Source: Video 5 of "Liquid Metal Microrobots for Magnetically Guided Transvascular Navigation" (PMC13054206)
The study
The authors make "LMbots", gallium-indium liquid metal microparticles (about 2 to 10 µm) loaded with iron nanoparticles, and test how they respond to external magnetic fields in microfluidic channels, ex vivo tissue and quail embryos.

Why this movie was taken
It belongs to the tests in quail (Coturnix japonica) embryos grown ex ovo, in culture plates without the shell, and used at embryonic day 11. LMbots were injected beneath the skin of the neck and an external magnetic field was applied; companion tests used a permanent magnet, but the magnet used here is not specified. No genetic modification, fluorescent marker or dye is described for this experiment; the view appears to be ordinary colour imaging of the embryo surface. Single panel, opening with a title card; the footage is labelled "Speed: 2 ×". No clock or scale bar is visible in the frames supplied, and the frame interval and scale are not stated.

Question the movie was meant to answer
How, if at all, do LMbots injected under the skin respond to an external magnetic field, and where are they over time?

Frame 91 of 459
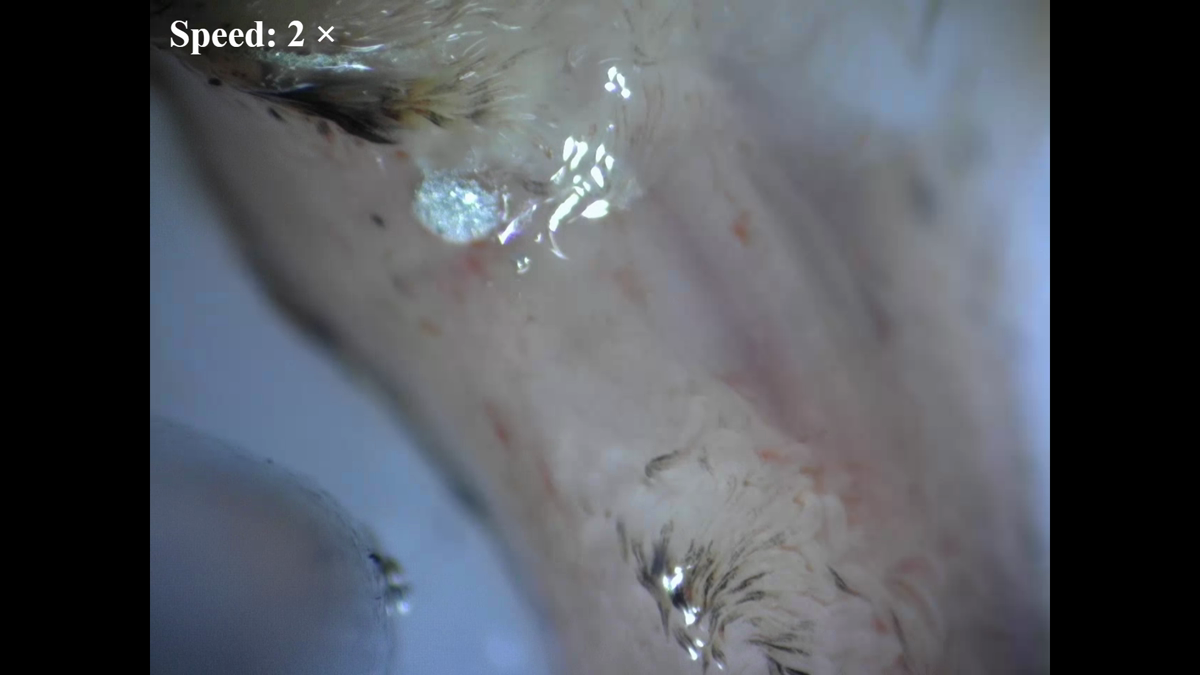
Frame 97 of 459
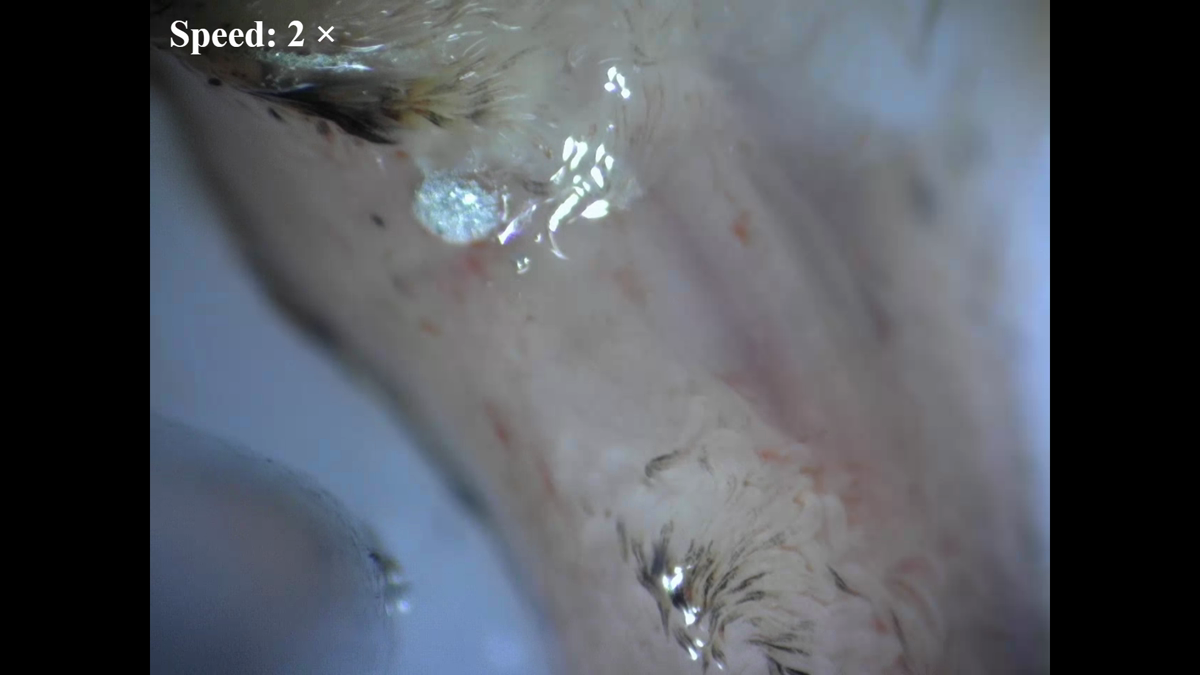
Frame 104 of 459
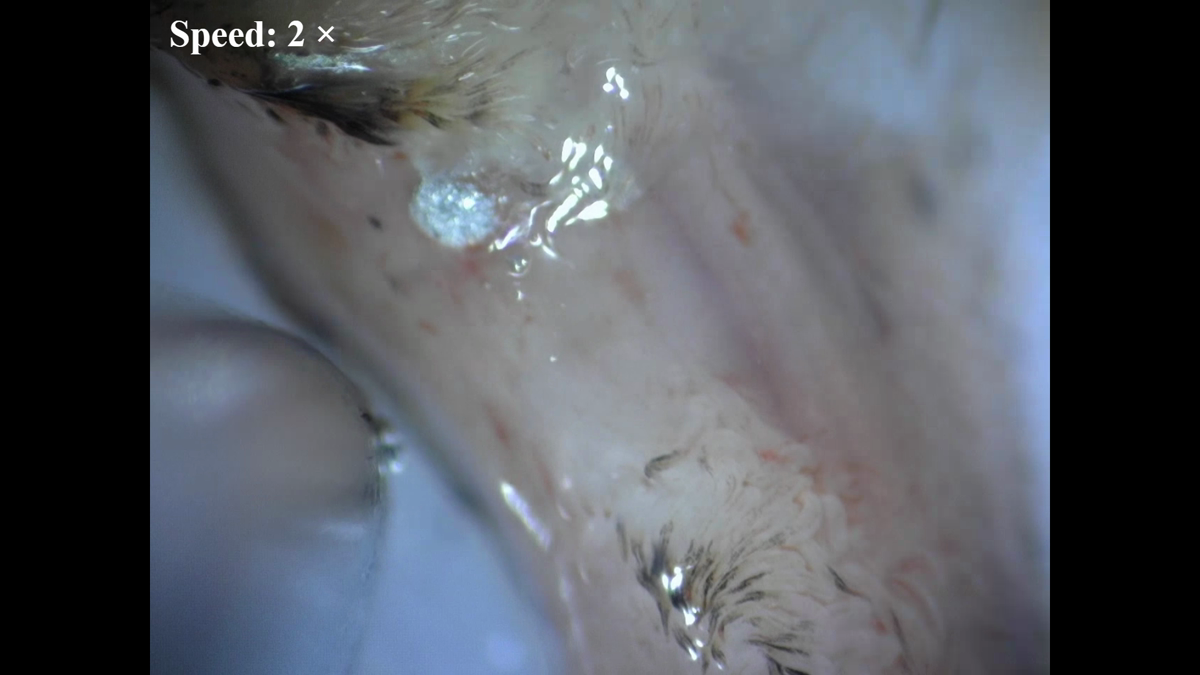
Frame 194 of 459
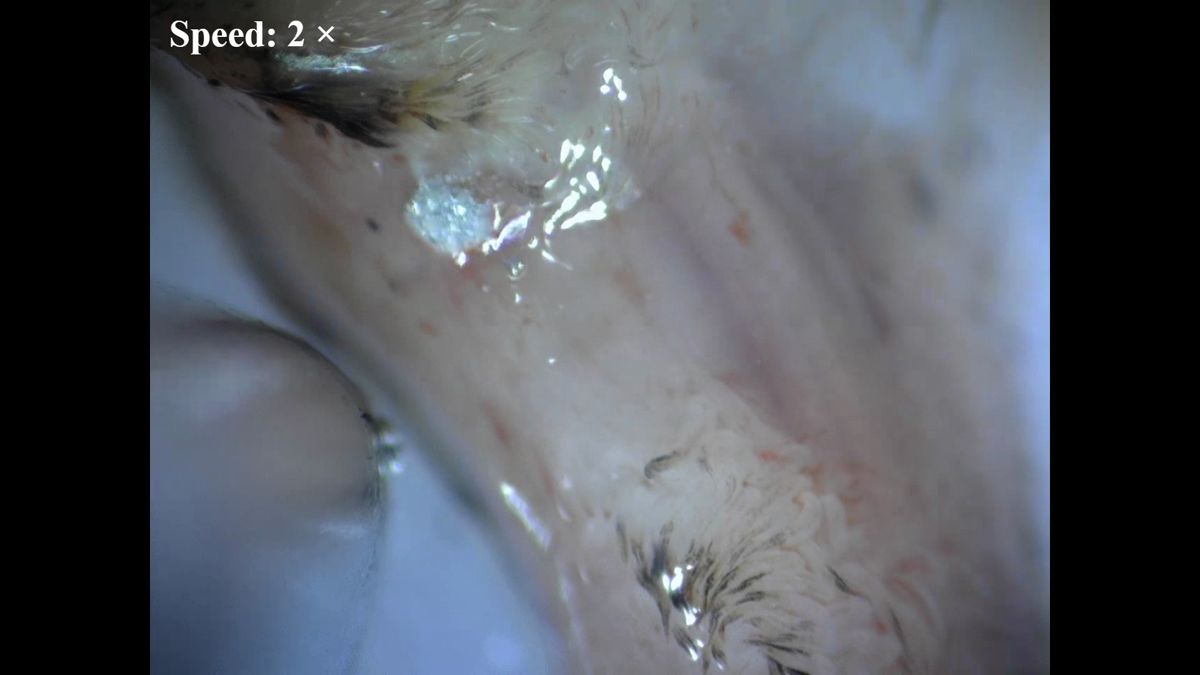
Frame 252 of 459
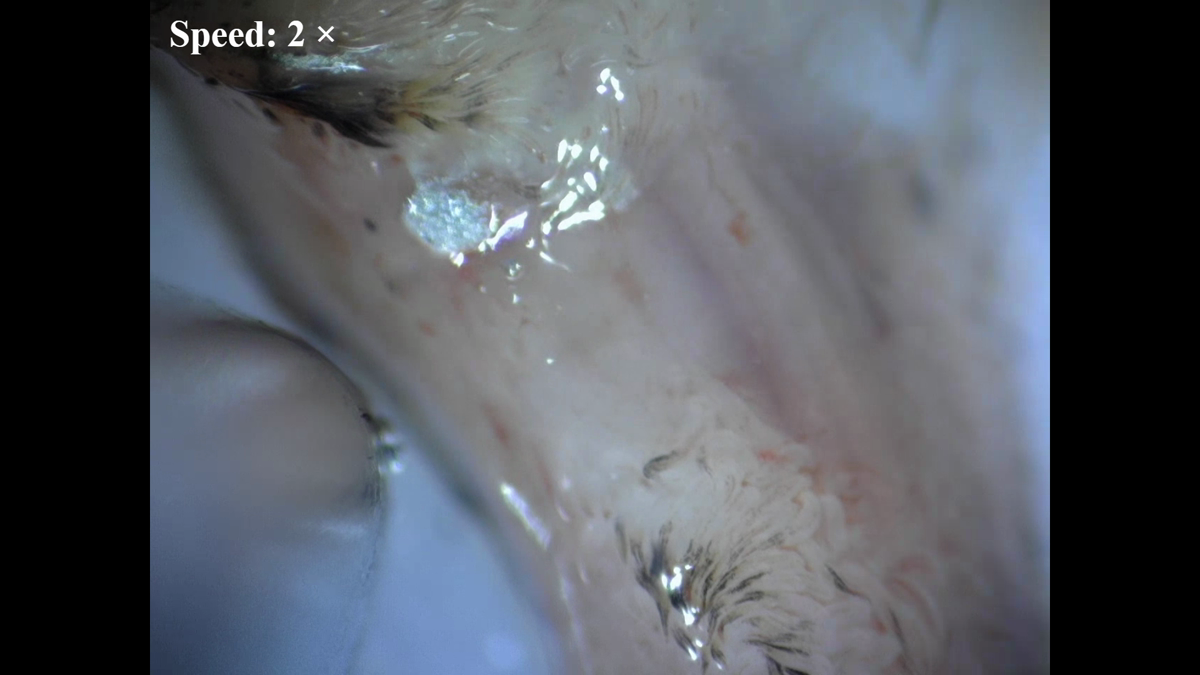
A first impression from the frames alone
Before contact is visible, displacement is centred on the deposit and points toward the approaching body. Seen: the body advances and stops with a background gap still visible. The deposit then moves toward it by about 15% of its own width, quickly and then slowly. The pigmented spot moves about half as far, and the lower feathers stay still. Inference: a push would drive skin away, and contact traction would move the near margin most, so a magnetic body force on the LMbots dragging dermis fits best. This is the strongest sign in the movie of a response to a field. The field state is not shown, and a link out of view is possible.

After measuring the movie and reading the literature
Likely magnet tugs liquid-metal deposit and nearby skin
In one quail embryo, a liquid-metal deposit under the neck skin shifted toward an approaching rounded body, probably the magnet, by about a seventh of its width, drew nearby skin along while the neck edge barely moved, and partly went back when the body withdrew.

The tests that would decide this, a nonmagnetic probe, an embryo without LMbots, a field record and a side view, are not in the files. What follows is one embryo.

A rounded body, probably the magnet, approaches a liquid-metal deposit under the neck skin. From frame 97 to 194 the deposit shifts 12.5 pixels, 14% of its width; a pigmented spot beside it shifts 6.8 and lower feathers under one. A block map with highlights clipped agrees: largest at the deposit, less with distance, almost nothing on the far flank. The direction, 128.5 degrees, matches the nearest body rim, about 130. The facing skin edge, which a push or contact traction should move most, shifts 1.25 pixels or less at 9 of 10 places. Movement starts with the body steps and creeps on after the body stops. The first reader's visible gap needs a caveat: it shrinks to an unresolved line between two open ends.

The movie holds a weak on-off test. In 3 of 3 large body moves before overt contact, the deposit moved as predicted: toward the body, back on retraction, toward it again, each time more than the skin around it. The peak was near the deposit in 2 of 3.

Several measurements go the other way. In the withdrawal at 451-454, after contact, the deposit moved slightly the wrong way; counting the two later contact moves tested, the peak is near the deposit in only 2 of 5. Recoil after the first retraction was small. A leftward drift at 194-264, with the body still, also was larger near the deposit, so loose skin around the wound may shape part of the pattern. Compression makes exact zeros soft.

I put magnetic attraction dragging attached skin at about 75%. The movement and its pattern are seen; the field, the body's identity, the attachment and the viscoelastic cause are inferred.

The spot-to-deposit gap stays 30-34 pixels from frame 97 to 354 and looks alike at 451. So in this footage the deposit moves largely with the skin, not through it, although it outruns the spot, so some slip or shear remains possible.

The paper reports magnet-guided subcutaneous motion in a sentence and in Figure 4c, without displacement or any mention of the skin moving; the supplement search found nothing. The nearest work opened is the magneto-motive imaging review PMC8825589: magnetic particles displacing tissue against viscoelastic resistance is established. Only the setting is new, and the interest is modest.

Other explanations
1. Contact out of view (membrane, liquid film, dish, hand) acting on a loose injection wound. For: new glints on wet skin at 104; drift is also larger near the deposit, so that skin may simply be looser. Against: direction to the nearest rim, still flank and feathers, sign follows the body in 3 of 3. About 12%.
2. Push or edge traction by contact. For: gap closes to an unresolved line. Against: skin edge moves 1.25 px or less at 9 of 10 places while the deposit moves 12.5. About 4%.
3. Spontaneous movement or drift. For: real drift at 194-264, and it peaks near the deposit. Against: leftward rather than toward the body; coincidence with three body moves. About 6%.
4. Optical or compression artefact. For: changing glints, frozen blocks. Against: pigmented spot moves 6.8 px at correlation 0.97; smooth field with glints clipped. About 3%.

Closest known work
Nearest: PMC8825589 (opened), review of magneto-motive imaging. Same: field pulls magnetic particles, labelled tissue is displaced against viscoelastic resistance and returns. Differs: oscillating fields, nanoparticles, ultrasound/OCT. Left as new: only the setting, a liquid-metal deposit in quail embryo skin moved by one approaching body and seen by eye. 
PMC10996324 (opened): magneto-motive ultrasound; describes subcutaneously injected magnetic particles reaching lymph nodes, displaced by a field. Own data are phantoms, simulation and mouse lymph drainage. 
PMC5264015 (opened): magnetic liposomes in Drosophila embryo epithelium deformed by micro-magnets; cell scale, pulsed. 
PMC8058715 (opening only): magnetomotive OCT elastography in melanoma. 
PMC13054206 (opened): the source.

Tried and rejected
Misplaced template boxes were redone in a check. Deposit outline by colour merged with glints; not used. The tip tracker in a check read the re-approach as a retreat; replaced by direct search, whose values at 336 and 346 (low score or unreliable rim) are also not used. 2D margin boxes were contaminated by the body; replaced by edge profiles. Frames 314-336 are blocky and nearly frozen: not counted either way. Automatic spot position fails after 367 and jumps by 451; late frames were judged by eye. Contact moves 340->343 and 354->358 move the feathers more than the deposit and cannot test the claim. Searches found no report of this with liquid-metal deposits in embryo skin; six to eight hits per search is not proof of absence.

